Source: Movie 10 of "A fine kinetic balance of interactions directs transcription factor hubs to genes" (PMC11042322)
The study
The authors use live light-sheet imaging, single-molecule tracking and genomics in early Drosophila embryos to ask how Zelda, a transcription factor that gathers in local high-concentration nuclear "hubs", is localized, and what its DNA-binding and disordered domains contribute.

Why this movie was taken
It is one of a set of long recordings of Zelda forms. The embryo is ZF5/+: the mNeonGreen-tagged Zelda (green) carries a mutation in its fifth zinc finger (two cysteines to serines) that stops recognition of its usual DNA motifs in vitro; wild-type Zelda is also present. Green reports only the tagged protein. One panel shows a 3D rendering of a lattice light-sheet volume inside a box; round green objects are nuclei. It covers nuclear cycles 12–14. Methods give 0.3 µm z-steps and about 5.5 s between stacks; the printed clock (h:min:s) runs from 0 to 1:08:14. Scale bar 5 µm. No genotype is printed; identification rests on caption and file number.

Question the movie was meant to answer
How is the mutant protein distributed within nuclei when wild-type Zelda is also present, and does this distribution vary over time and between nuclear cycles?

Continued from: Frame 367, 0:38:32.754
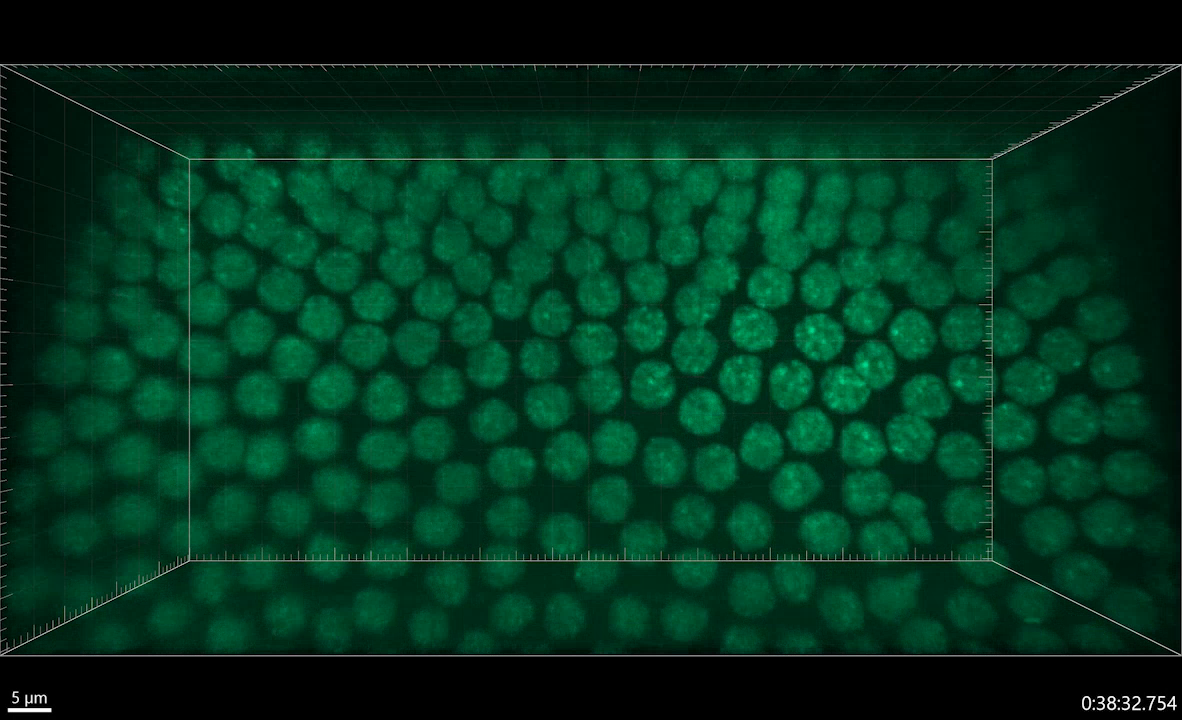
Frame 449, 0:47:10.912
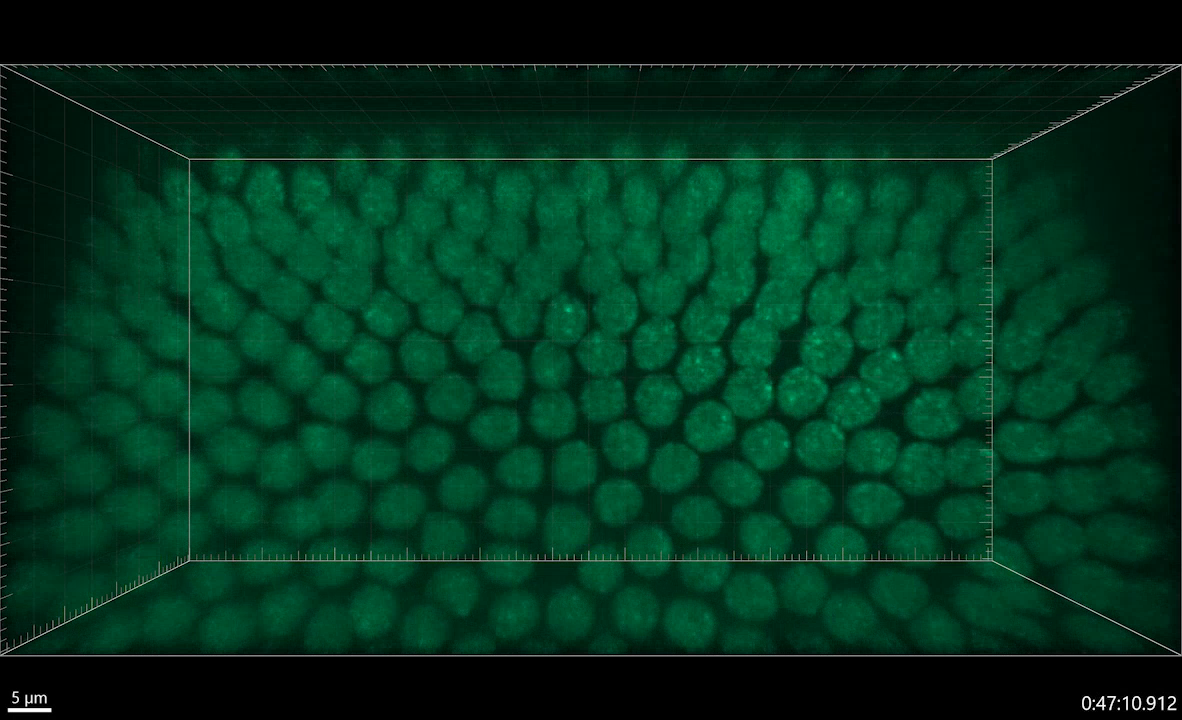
The cycle-14 nuclei are still in interphase. They widen more slowly, from about 5.2 to 5.5 µm in over eight minutes, and are probably beginning to lengthen inward. Nuclei toward the field margins, where the perspective view reveals their sides, progressively stretch into ovals and columns along their depth. In other work, cycle-14 nuclei elongate this way, driven by microtubules, as cells form around them; neither microtubules nor membranes are labelled here. Equal growth in all directions is therefore no longer a safe assumption for volume.

Mutant Zelda dims gradually, with no sign of escape. Several central nuclei keep distinct spots on the dimmer background, some at the rim. Most come and go, but one central nucleus has a focus that flickers at the same place for more than four minutes, from about 42:30, and is usually the brightest spot there. The mutant can therefore be recruited again and again to one site. A strongly bound locus, a long-lived hub shared with wild-type Zelda or compact chromatin could explain it.

The lobed bodies blur, fade and disappear within about seven minutes. That fits defective nuclei sinking from the cortex, as in known nuclear fallout, though loss of the protein could look similar.

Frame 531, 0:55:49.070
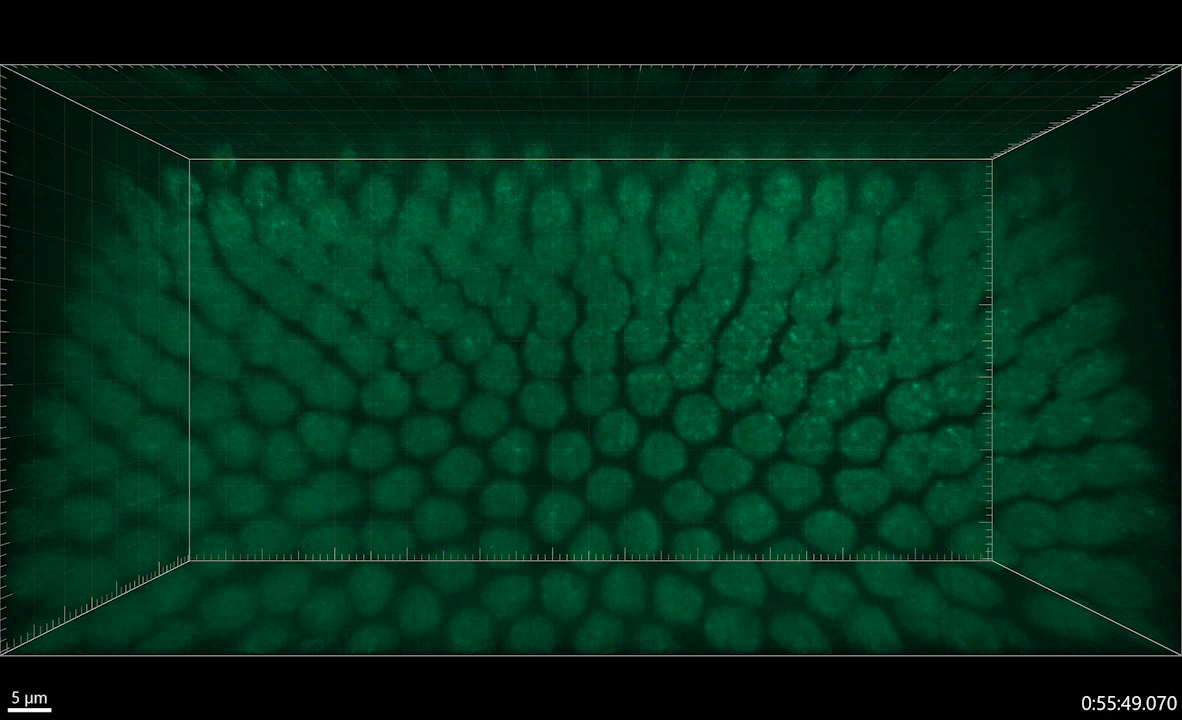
The embryo is holding its nuclei in a prolonged cycle-14 interphase. About 21 minutes after refilling, they have outlasted the roughly 16 minutes before foci dispersed in cycle 13, yet there is no abrupt smoothing or escape of mutant Zelda. In other work, this pause accompanies cellularization and major zygotic transcription.

The nuclei appear to lengthen further into columns while those seen end-on stay near 5.5 µm wide. Continued inward elongation is likely, although a field-wide shift also exposes more of their sides.

Mutant Zelda dims slowly and most foci weaken; dilution, bleaching or protein loss could contribute. The long-lived focus in one central nucleus persists, flickering at nearly the same place and flaring strongly at about 48:40 and 51:20. It is a single recurring site, and weaker flares continue there to the end of the interval. Flickering on a stable site fits a locus that repeatedly gathers the mutant, although movement through the sampled depth could produce some of it. Many weaker spots remain scattered through side-viewed nuclei rather than gathered in one cap. Most foci thus fit dispersed hubs, while the exceptional site could be a strongly bound gene cluster or compact heterochromatin.

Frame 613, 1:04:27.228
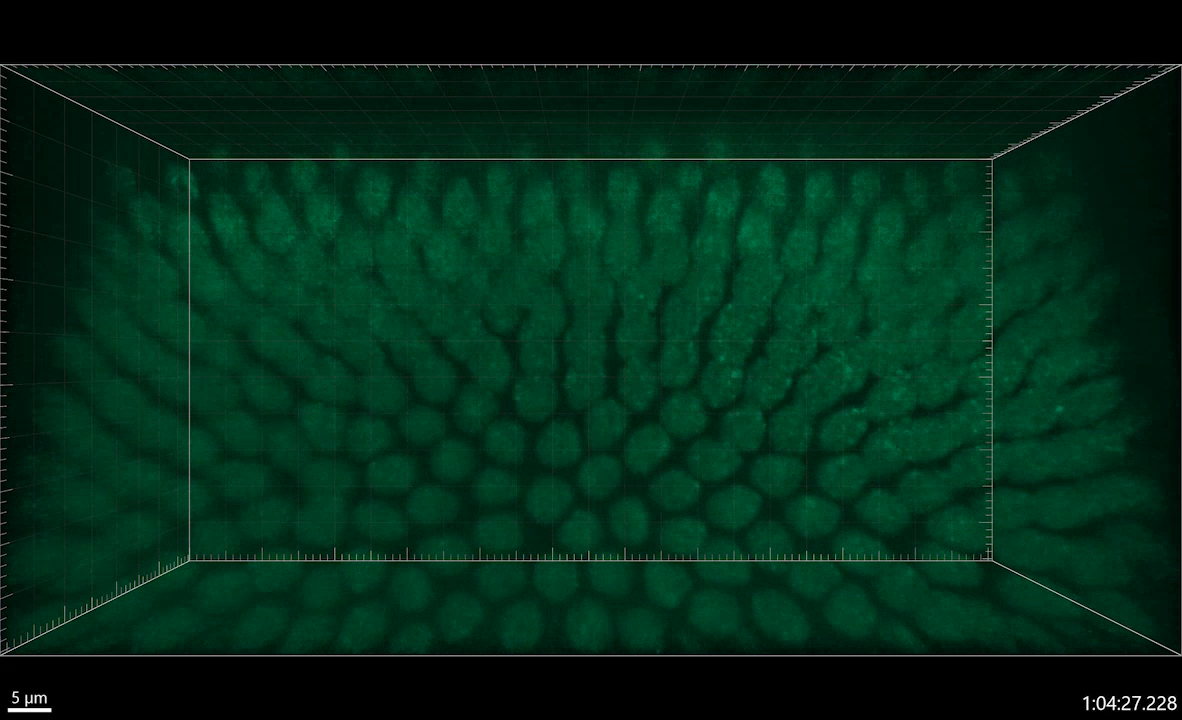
The embryo is still in its long cycle-14 interphase, about 29 minutes after the nuclei refilled, and mutant Zelda is declining gradually. Nuclear signal falls step by step over nearly nine minutes while the gaps between nuclei stay dark, so the protein is not escaping as it did before mitosis. Zelda turnover could contribute, although bleaching and dilution would look similar.

The nuclei seem to extend further inward, with longer columns where their sides are visible and end-on widths shrinking slightly, from about 5.3 to 5.1 µm. This supports continued elongation, although overlapping neighbours and a field shift exaggerate it.

The foci weaken progressively, without the abrupt, coordinated loss of earlier cycles. End-on nuclei become almost smooth, but side-viewed nuclei keep scattered, changing spots. A bright spot still flares now and then, until about 1:02, where the long-lived focus had been, though crowding makes it harder to be sure that this is the same nucleus. The mutant can therefore still occupy local sites late in cycle 14, whether hubs shared with wild-type Zelda or compact chromatin. Because surviving spots cluster in one part of the field, uneven detection may hide others.

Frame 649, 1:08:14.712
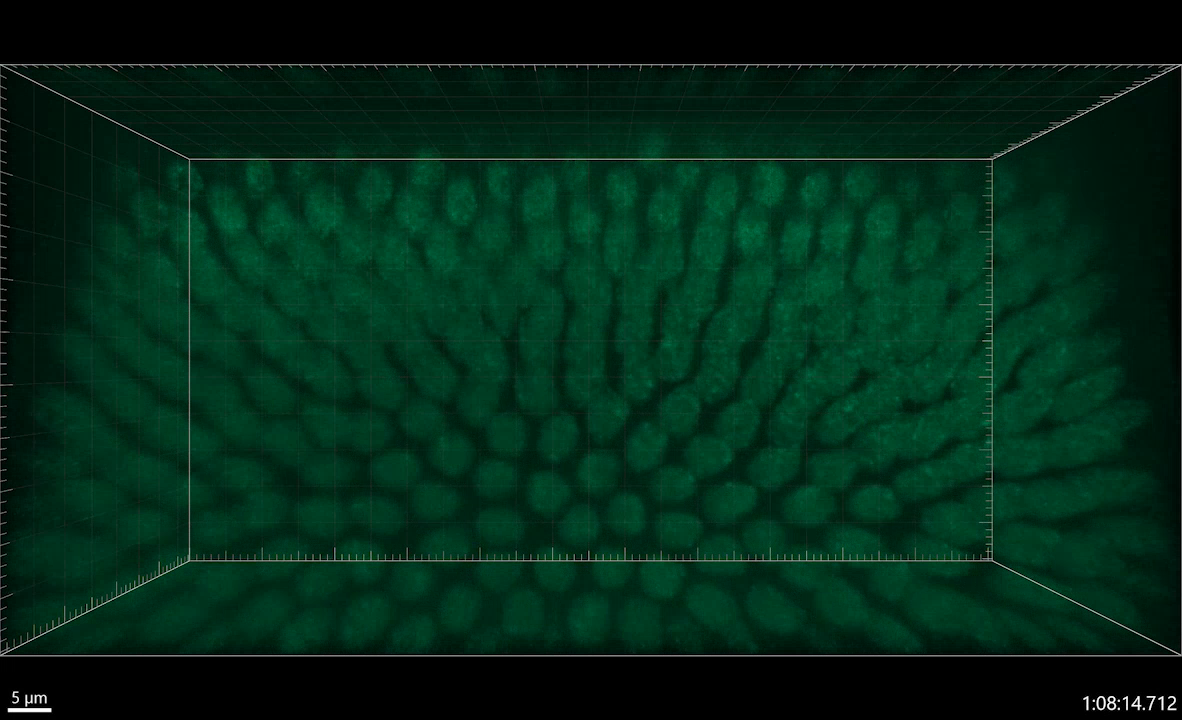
The embryo remains in cycle-14 interphase about 33 minutes after its nuclei refilled, with little net change. Mutant Zelda dims only slightly and the gaps between nuclei stay dark, so there is still no sign of release into the cytoplasm. Nuclei stay columnar where their sides show. Those seen end-on may be slightly narrower, as continued elongation could produce, but the difference is near the measurement limit.

The mutant's small foci keep appearing and fading in side-viewed nuclei. They look weakest at the end, yet several were distinct less than 40 seconds earlier, so this is fluctuation, not a terminal loss. An end-on nucleus also showed a brief bright focus then, so smoothness there does not mean it cannot form them.

Across three cycles, the mutant thus repeatedly forms many changing foci. Most are brief, but some recur at fixed places for minutes, most clearly in one cycle-14 nucleus. Wild-type Zelda could help recruit it, but this movie cannot separate that from binding through the mutant's remaining domains.

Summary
Maternal Zelda enters the embryo's synchronously dividing nuclei and helps open chromatin for zygotic transcription. In presumed cycle 12 (0:00–8:38), nuclei swell from about 5.4 to 8.7 µm while mutant Zelda, importing but increasingly diluted, forms changing patches and small spots. These smooth out near 8:00. The nuclei leak into the cytoplasm around 8:38 and divide without lit chromosome plates. Daughters reimport the pool by 13:29, already patchy. In cycle 13 the mesh becomes distinct spots that keep their number and relative contrast as the nuclei dim (16:13–27:50), then mostly disperse by about 29:00, before the nuclei empty. Cycle-14 nuclei, smaller and about twice as numerous, refill from 34:07. Patches and gaps become bright spots by 38:33. The nuclei then stay in interphase to the end (1:08:14), probably elongating inward as columns, while mutant Zelda and its foci fade gradually. Turnover, dilution and bleaching could all contribute.

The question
Partly answered. With wild-type Zelda present, the mutant is nuclear and uneven: many small foci, some at the rim, sit on a diffuse background (16:13, 36:39). The distribution does vary. Much of the pattern changes within about 12 seconds, but part survives for a minute, and some foci recur at fixed places for minutes (19:22–22:06; one cycle-14 nucleus from 42:30 to about 52:00). Foci are lost around mitosis (8:38, 30:07) and return afterward. The sequence recurs in cycles 13 and 14, but cycle-14 foci weaken slowly without abrupt release. The movie does not show whether wild-type Zelda recruits the mutant, or whether foci are hubs or compact chromatin. Dimming also limits comparison of focus number between cycles.

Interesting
1. Foci mostly disperse before most nuclear signal escapes, in both mitoses (7:20–8:38; 28:00–30:07). In the companion wild-type recording, foci instead stand out as the nuclei drain, and wild-type Zelda is reported to stay with chromatin until the end of prophase (PMC6307861). Losing zinc finger 5 may let the mutant release early. Moderately sure of the difference, with one embryo each and some grains lingering here. Test by imaging differently tagged mutant and wild-type Zelda in the same nuclei, with histone and an envelope-permeability marker.

2. One cycle-14 nucleus keeps a focus flickering at the same place for about ten minutes (42:30–52:00, weaker later). A mutant with a disabled DNA-binding finger may be repeatedly recruited to one locus or to compact chromatin. Sure that the site recurs, unsure what it is. Test with locus tags, HP1 and wild-type Zelda in another colour, and by repeating without wild-type protein.

3. Two neighbouring nuclei stay bright as the others empty (30:07); two abnormal bodies, similarly arranged, refill late (35:23–36:39), and the lobed one vanishes by about 47:00. These could be delayed, damaged nuclei whose daughters drop from the cortex. Moderate confidence, since lineage was not traced. Test with histone and centrosome markers, deeper imaging, and Chk2 mutants.

